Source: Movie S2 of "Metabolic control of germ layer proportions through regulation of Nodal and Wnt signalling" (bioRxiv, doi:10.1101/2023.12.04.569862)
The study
The authors use gastruloids, 3D aggregates of mouse embryonic stem cells that form cell types of all three germ layers, to test how glucose metabolism relates to signalling and cell fate. No CHIR99021 (a Wnt activator) is added in their standard culture.

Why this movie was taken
It shows a gastruloid treated with 2-deoxy-D-glucose (2-DG, a glycolysis inhibitor; 6 mM in the related figure) between 24 and 48 hours post aggregation; Movie S1 appears to be the untreated control. The cells (E14 line) carry a T/Bra::GFP reporter for Brachyury, a primitive streak and early mesoderm marker. Single panel, one aggregate. The frames appear in a blue-violet colour scale; the colour code is not explained, and whether transmitted light is overlaid is unsure. The printed clock runs from 24:00 to 92:20, apparently hours:minutes post aggregation, about 10 min per frame (411 frames). Scale bar length is not given.

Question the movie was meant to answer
How do reporter signal, size and shape of the aggregate behave during and after 2-DG treatment?

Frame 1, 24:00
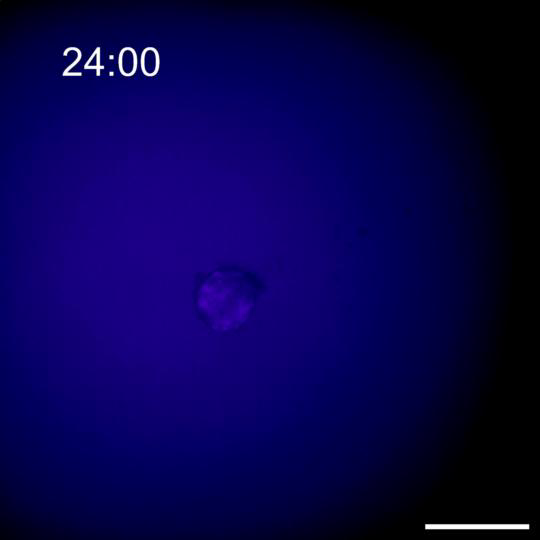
The mouse embryonic stem cells have gathered into a single compact, nearly round aggregate with no visible long axis. Cadherin adhesion and cortical tension probably hold it together and round it up. In gastruloids generally, such cells leave naive pluripotency for an epiblast-like state, after which Wnt and Nodal signalling switch on Brachyury. Its expression then gathers at one pole, and that posterior-like end extends as mesoderm and its progenitors form. No CHIR99021 is added in the standard culture here, so the cells must supply this signalling themselves.

The experiment tests whether that step depends on glucose use. Cells take up 2-DG and phosphorylate it to a product that cannot proceed through glycolysis and that inhibits the pathway's early enzymes. This limits ATP and biosynthetic precursors; 2-DG can also disturb the N-glycosylation of secreted ligands and receptors, so a change in fate would not by itself point to energy shortage.

At 24:00, the start of treatment, T/Bra::GFP shows no polarised domain. The faint, patchy signal within the aggregate barely exceeds the medium's glow and could be low reporter activity, autofluorescence or transmitted light. This is therefore the starting state, before 2-DG has had time to act.

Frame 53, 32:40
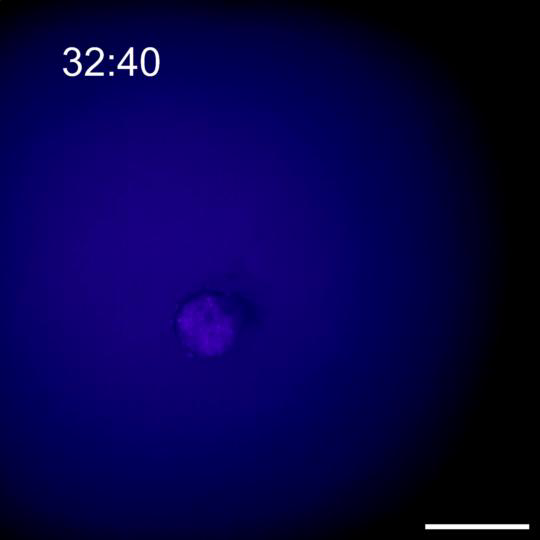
Under 2-DG, the aggregate holds together and probably still grows a little. Its brighter body keeps nearly the same width, but a darker flank attached to one side since 24:00 has broadened. If that flank is tissue, the whole has widened by roughly 10–15% in 8 h 40 min, against nearly a fifth for mouse embryonic stem cells dividing every 12 h. A block of glycolysis, starving cells of ATP and of carbon for nucleotides and lipids, is therefore not yet obvious as growth arrest; the soft edge of the flank makes the figure uncertain. A few small bright specks come and go at the surface, possibly shed or dying cells, without widespread breakdown.

The T/Bra::GFP signal rises only slightly above the medium, to less than twice its starting excess, and forms no pole. This could be weak expression, autofluorescence or better focus. It is not simply too early for Brachyury: the untreated aggregate of the companion movie, equally dim at 24:00, already shows more than three times its starting excess. The treated cells are thus falling behind during the first hours of exposure.

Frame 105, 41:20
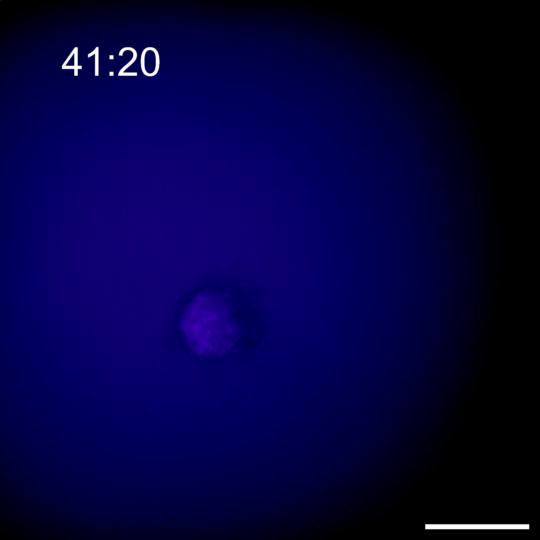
The aggregate's growth is slowing after more than 17 hours in 2-DG. It is still compact, and its brighter body is no wider than at 32:40, while the darker flank has spread a little. Counting that flank as tissue, the whole gains only about 5–10% in width over this interval, against 18% for 12-hour divisions. Division has probably slowed as precursors and ATP run short, though cell loss could also offset it: the flank may include loose or dying cells as well as live tissue outside the focal plane. Enough cells evidently remain alive and adherent to keep the tissue together.

The T/Bra::GFP signal has not switched on. Its slight excess over the medium peaks around 35–38 h and has begun to fade. The side away from the dark flank stays marginally brighter, but this gradient is weak and may only reflect tissue thickness. In the untreated aggregate the reporter has meanwhile risen to about six times this level, and it concentrates toward one side from about 36–38 h. The treated cells are therefore missing the period in which untreated cells activate Brachyury and break symmetry; whether they can still do so later can be judged after 48 hours.

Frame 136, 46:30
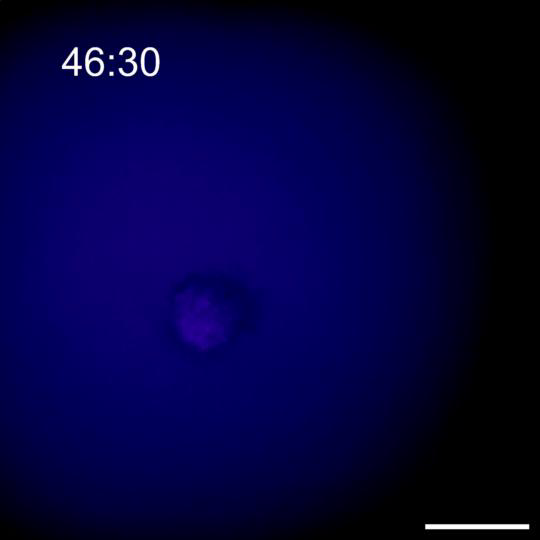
The aggregate's growth has nearly stalled toward the end of the 2-DG window. Its overall width, counting the darker flank, is about the same as at 41:20, whereas 12-hour divisions would add about a tenth. Since 24:00 it has widened by roughly a quarter, about one volume doubling, against about 50% for unchecked division and a similar gain in the untreated aggregate. The cells have therefore been slowed rather than fully arrested, and enough adhesion persists to hold them together.

The dark, uneven flank was present from the first frame and has broadened slowly. It moves with the aggregate, and a dark speck appears within it near 44:30, so attached tissue with little reporter signal, partly out of focus, is likelier than shadow; loose dying cells remain possible.

The T/Bra::GFP signal shows no induction. Its slight excess over the medium has fallen by nearly half from the peak, more than the medium has dimmed, which could be fading weak expression or drift out of focus. Bright patches shift from place to place, though the side away from the dark flank stays marginally brighter through most of the window. The untreated aggregate now exceeds the medium nearly ten times as strongly, with a clear pole.

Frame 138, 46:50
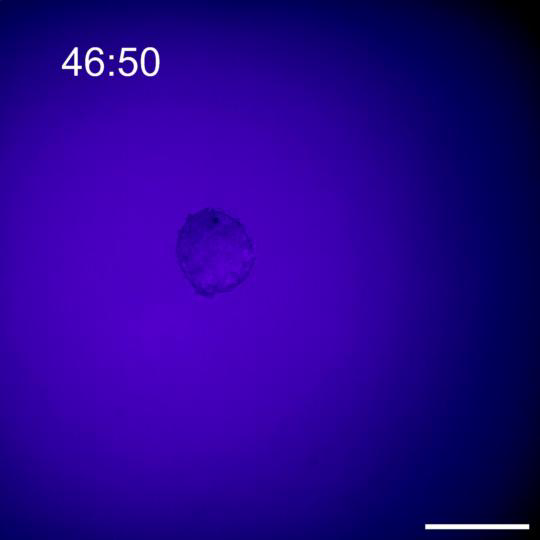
The cells have probably just been taken out of 2-DG. Between 46:40 and 46:50 the medium brightens about twofold, and the aggregate shifts position and comes into sharper focus, as expected from a medium change near the nominal 48 h. The untreated aggregate's movie shows the same jump at the same clock time, without a matching gain in its strong reporter signal, so fresh, more fluorescent medium (for instance from riboflavin) explains it better than exposure or the drug. Brachyury induction cannot explain it, because GFP needs longer to mature and the gain is in cell-free medium.

The aggregate survives the handling in one piece, so its adhesion is sound. Its slightly oval, bumpy outline appeared too fast for growth or elongation and probably reflects turning and focus. That outline spans the former bright body plus its dark flank, and a dark spot seen in the flank at 46:40 appears to sit now near the edge of the aggregate's darker side. The flank was therefore probably out-of-focus tissue.

The opposite side is slightly lighter, through weak T/Bra::GFP or thinner tissue, but it barely exceeds the medium and is nothing like the untreated pole. Release should be gradual, since phosphorylated 2-DG lingers inside cells.

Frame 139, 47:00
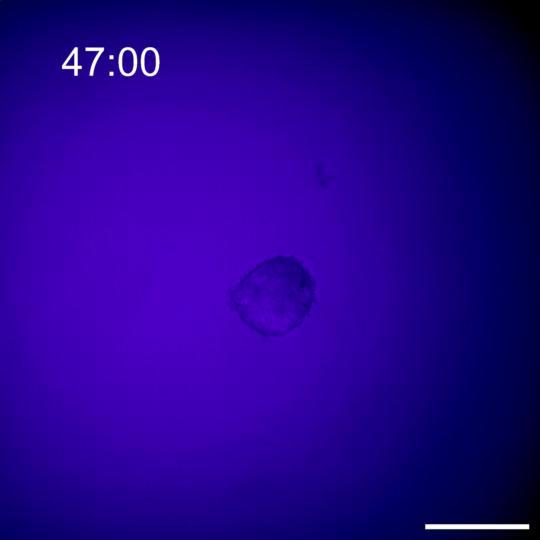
The aggregate has been carried and turned as a whole, and its cells have not visibly changed state. In 10 minutes it moves by about its own diameter. The dark spot near its edge and the small bump opposite both swing clockwise by roughly a quarter turn or slightly less, keeping their places relative to each other. That is how an unattached, cohesive body drifts and rolls in moving fluid, probably still settling after the medium change; active migration this fast is unlikely. Holding together while tumbling again indicates sound adhesion.

The bump travels with the tissue, so it is a real surface feature, not only an effect of focus as I implied at 46:50. It may be loosely attached or dying cells, and it carries no distinct T/Bra::GFP signal that would make it a posterior pole. A small clump now visible nearby could be shed cells or debris stirred up by handling.

The medium stays bright, while aggregate size and reporter show no clear change. Ten minutes is too short to judge recovery from 2-DG.

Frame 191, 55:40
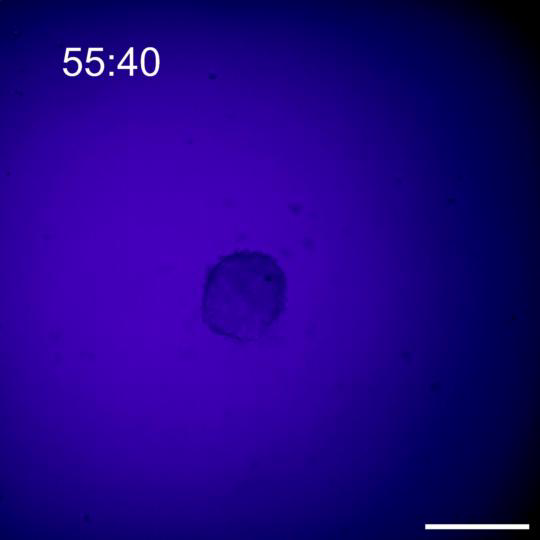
With 2-DG now probably removed, the aggregate resumes growth while staying compact. From 48:30 to 55:40 its mean diameter increases by roughly 12–14%, nearly all of it after 49:50, close to the 15% expected from 12-hour divisions. This suggests that after a lag of about three hours glycolytic flux, and with it biosynthesis and division, returns quickly, although turning or slight flattening could account for part of the increase.

The tissue also settles. After a last tilt near 52:10, which briefly brings a bump back into profile, the dark spot stays on one flank and outline changes owe less to tumbling. The cells form a rounder, slightly boxy body, probably as adhesion and surface tension draw the surface in. Several nearby particles hold their positions, which argues against heavy ongoing shedding.

The cells show no T/Bra::GFP rise. The side opposite the dark spot loses the slight excess over the medium it had at release, and the whole aggregate becomes darker than the medium, as expected of thickening tissue with little GFP displacing glowing medium. Over the same hours the untreated aggregate elongates behind a bright pole, so growth has returned here without that step.

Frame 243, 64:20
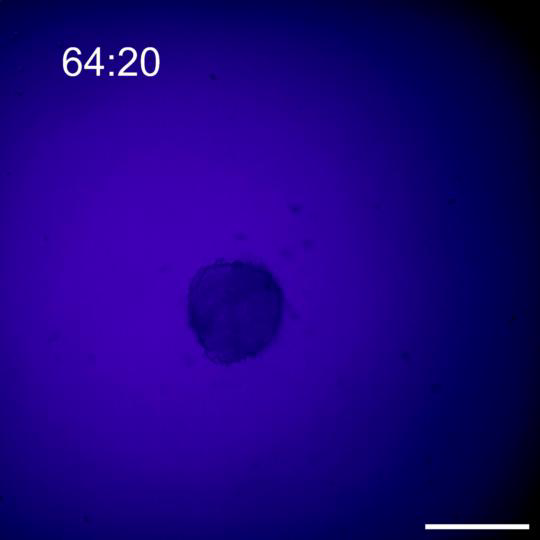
The cells keep growing at not far below an unchecked rate, so the growth effect of 2-DG seems largely reversible. Mean aggregate diameter increases by about 13–15% in 8 h 40 min, against the 18% expected from 12-hour divisions, a pace similar to or slightly slower than that before 55:40. The gain comes mainly before 61:30, but turning makes finer timing uncertain. The tissue also darkens against the medium, which fits a thicker body and argues against simple flattening. Recovered glycolysis probably again supplies ATP and precursors for division.

The aggregate bulges to a blunt corner on one flank from 57:10, then is rounder by 64:20. Uneven growth or cell rearrangement followed by surface tension could do this. Rotation could also contribute, since the dark spot drifts toward the edge and disappears from view. The bulge therefore cannot be called elongation.

The cells show no T/Bra::GFP rise or pole, and the earlier lighter side has evened out. Dense tissue could mask weak signal, but not a pole like the one in the untreated aggregate, which stands far above the same medium. Growth has recovered without comparable Brachyury activation.

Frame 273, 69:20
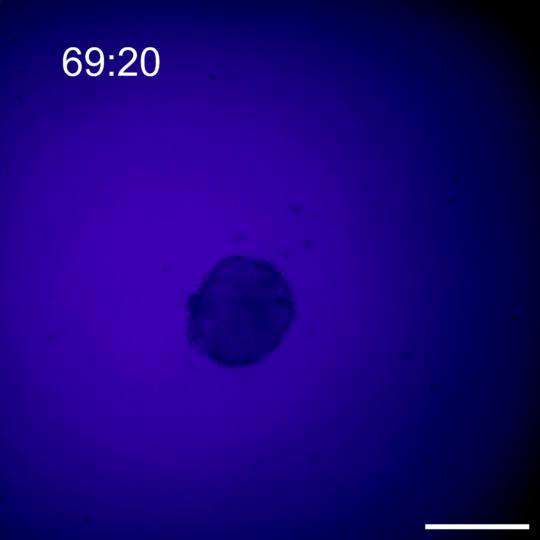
The aggregate keeps growing, at or somewhat below an unchecked rate. Its mean diameter rises by about 7–10% in 5 hours, depending on how the margin and a small knob are counted, against roughly 10% expected from 12-hour divisions. Growth has now continued for about 19 hours, so the cells' recovery from 2-DG looks sustained, probably with glycolysis again feeding biosynthesis. The particles nearby do not visibly accumulate, so the tissue is not shedding heavily.

The cells do not build a clear long axis. The body stays only slightly oval, though its longer direction tilts and a small dark knob stands out on one flank from 68:30. The knob could be local crowding, cells about to detach, or a feature turned into profile. A dark spot is visible again near the opposite edge, which suggests continued slow turning if it is the earlier one.

About 22 hours after the presumed release, T/Bra::GFP shows no resolvable rise or pole, whereas the untreated aggregate has a long body with a bright reporter end. Proliferation has thus returned without comparable Brachyury activation. Dense tissue could still hide a weak signal, and a later rise cannot be excluded yet.

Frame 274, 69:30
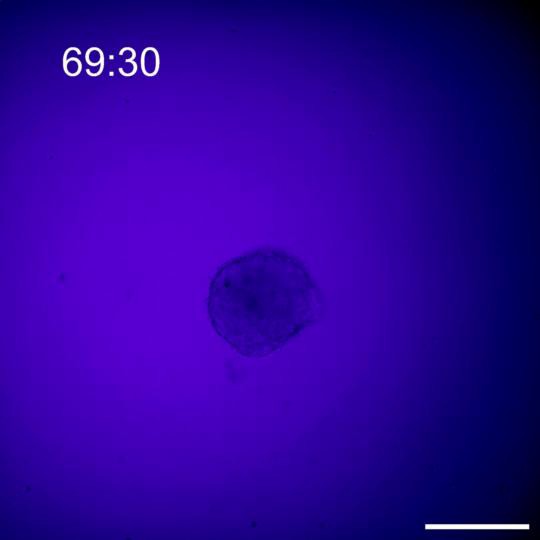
The gastruloid has probably just been given fresh medium again, near the nominal 72 h. As at 46:50, the medium brightens abruptly, the nearby particles are replaced by others elsewhere, and the aggregate shifts and sharpens. This recurrence, nearly 23 hours later, supports daily feeding as the cause of the first jump. Fresh medium restores glucose for the cells, but 10 minutes is too short for a visible growth response.

The tissue stays in one piece and keeps nearly the same diameter in sharper focus, so the earlier growth was not just blur. The dark spot now lies near the opposite flank; if it is the same one, the aggregate has rolled by more than a quarter turn. A thin, pale bulge now shows on one side, probably a loose or thinner cell layer turned into view rather than new elongation. It is no brighter than the medium, so it gives no evidence of a T/Bra::GFP-positive pole. A blurred clump nearby may be dislodged cells or debris.

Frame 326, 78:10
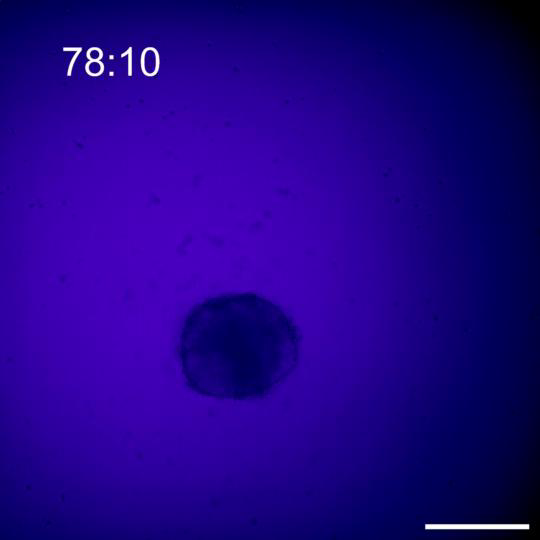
The aggregate thickens and reorganises more than it widens: its mean diameter rises only about 3–9%, depending on how its soft margin is read, in 8 h 40 min, against 18% for unchecked 12-hour divisions. It is now wider than tall, but only slightly. The core darkens markedly, mostly from 72:20 to 76:40, so cells may be packing more tightly or thickening the tissue along the viewing axis. The GFP-poor end of the untreated aggregate darkens in the same period, so this fits dense tissue displacing the glowing medium rather than an after-effect special to 2-DG. Division may also have slowed or been offset by cell loss.

The cells draw the pale bulge into a rounder contour, leaving a thin, lighter rim beneath a continuous outer margin. Its persistence makes an attached layer, or a small fluid space under one, likelier than loose cells; its identity is unknown. Particles appear nearby early, then hold their places, so they probably settled after feeding rather than being shed continuously.

More than 31 hours after presumed release, T/Bra::GFP shows no resolvable rise or pole. Denser tissue could mask weak signal, but the untreated aggregate's pole stays bright beside equally thick tissue.

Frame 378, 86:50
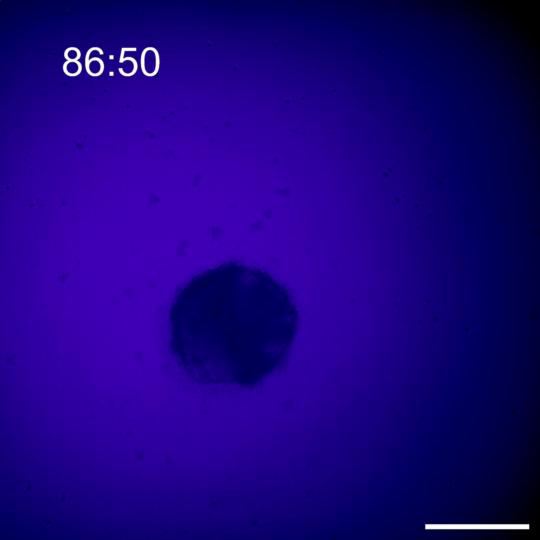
The aggregate widens again while rounding up, so its cells are probably still accumulating. Mean diameter rises by about 10–12% in 8 h 40 min, against 18% for 12-hour divisions. The slow widening before 78:10 was therefore not a lasting arrest, and orientation or thickening may have hidden some growth. Still, diameter has gained only about 15–20% since 69:30, against roughly 40% expected, so net growth is now slower than the early rebound from 2-DG. The untreated aggregate also falls short of that pace over the same hours, so the slowdown need not be a lasting effect of the drug.

Until 81:00 the tissue mainly loses its slight oval, through surface tension or turning; clearer widening follows from 84:00. Rather than extending an axis, the cells fill or cover the lighter rim, and the dark region spreads toward the margin, consistent with thicker or denser tissue. One flank stays paler and granular, perhaps thinner or looser. Nearby particles do not accumulate, so heavy shedding is unlikely.

Forty hours after presumed release, T/Bra::GFP shows no resolvable rise or pole, and the pale flank does not exceed the medium. Growth has returned without visible symmetry breaking, although this dense tissue could still mask weak signal.

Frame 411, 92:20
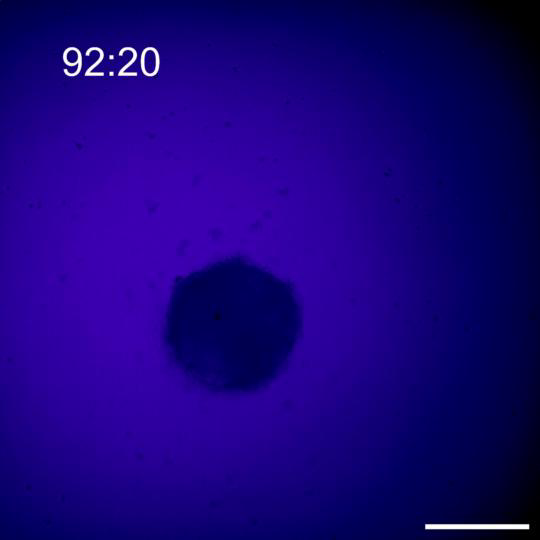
The cells keep adding tissue to a rounded, unpolarised body. Mean diameter rises by about 5–8% in 5.5 h, mostly before 89:30, against 11% for 12-hour divisions; a softer margin makes the figure uncertain. Combined with earlier gains, the aggregate has widened roughly 1.7-fold since presumed release, a little over two volume doublings if spherical. Its proliferative capacity therefore outlasted 2-DG.

The pale flank gradually darkens to nearly match the core, probably as cells fill or overlie it, although defocus could blend them. A few cells or fragments protrude at the opposite margin from about 90:30, too small and brief to be an axis. The dark spot that becomes distinct by about 88:00 then barely moves, so large-scale turning is unlikely; it may be a dead cell or debris.

More than 45 hours after release, T/Bra::GFP still shows no resolvable rise or pole. The untreated aggregate, though its reporter is now declining, still has a bright end and is clearly elongated. In this pair, then, 2-DG exposure goes with lost Brachyury activation and axis formation while growth recovers. Whether lost glycolysis or disturbed glycosylation is responsible cannot be read here; in another gastruloid study mannose rescued mesoderm from 2-DG, and removing glucose did not mimic the drug [PMC7619011].

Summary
Mouse embryonic stem cells cohere into a gastruloid that normally needs division, endogenous Wnt/Nodal signalling and a localised Brachyury domain to form an axis; 2-DG probably limits glycolytic energy and precursors and can also disturb glycosylation. From 24:00 to 46:30 this aggregate stays compact. Its brighter body hardly widens, but with the dark flank, probably tissue, the whole grows by about a quarter in width, against roughly 50% in the untreated aggregate: slowed growth, stalling after about 41:20, not full arrest. T/Bra::GFP rises only faintly, peaks around 35–38 h and fades, while the untreated reporter climbs to nearly ten times that excess and polarises. At 46:50 an abrupt jump in medium glow, present in both movies, marks a medium change and probably drug removal. From about 50 h the cells expand at or a little below a 12-hour-division pace until 69:20. After a second probable feed at 69:30, widening slows until about 78:10 while the tissue darkens, then resumes. By 92:20 the aggregate is about 1.7 times as wide as at release, a little over two volume doublings in 45 hours. It remains round, with no resolvable T/Bra::GFP domain, so growth capacity outlasts 2-DG without visible symmetry breaking.

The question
The movie answers this well when set beside its control. Size and shape: the aggregate grows slowly during treatment (24:00, 46:30), recovers afterwards (55:40, 69:30, 92:20), and never builds a lasting axis. Its bulges around 57:10–64:20 and 69:30 are transient or affected by turning. The untreated aggregate becomes clearly elongated by 55:40. Reporter: no strong T/Bra::GFP rise or pole appears at any time, only a faint early excess and a slight brightness bias away from the dark flank. The untreated aggregate, equally dim at 24:00, is already rising by 32:40, polarised by about 38:00, and keeps a bright pole to 92:20. A signal of that size could not be hidden by medium glow or tissue thickness, though a much weaker one could. The aggregate's switch from brighter to darker than the medium is mostly the brighter new medium, then thickening GFP-poor tissue, and is not itself a measure of Brachyury loss. One aggregate of each kind cannot exclude normal variation or separate glycolysis from other effects of 2-DG.

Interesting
1. Widening slows at 69:30–78:10 while the core darkens. The cells may be compacting, thickening the tissue or dividing less; late growth could also meet nutrient or oxygen limits. The GFP-poor end of the untreated aggregate darkens then too, so this is probably not special to 2-DG. The slowdown is moderately certain, its cause is not. Light-sheet volumes with EdU and cleaved-caspase staining would separate these.

2. A thin, pale rim appears at 69:30, becomes rounder by 78:10 and is filled or covered by 86:50–92:20. It could be an epithelial layer over a small fluid space, or simply loosely packed cells. Confidence is low, since turning first exposed it. Optical sections stained for E-cadherin, laminin and lineage markers, including endoderm, would test this.

3. The cells regain growth but not a visible pole, although the drug covered only the hours in which untreated cells switch on and polarise Brachyury. In gastruloids T can polarise by 48 h without added Wnt activator [PMC11607688], so there may be a limited window for this choice; that is a guess. Energy shortage is not the only candidate: elsewhere mannose rescued mesoderm in 2-DG-treated gastruloids and glucose removal did not copy 2-DG, at a later treatment time [PMC7619011]. Shifting the 2-DG pulse, adding mannose, removing glucose, and adding CHIR99021 or Nodal at release would help, with Brachyury staining and longer imaging to detect masked or delayed expression.

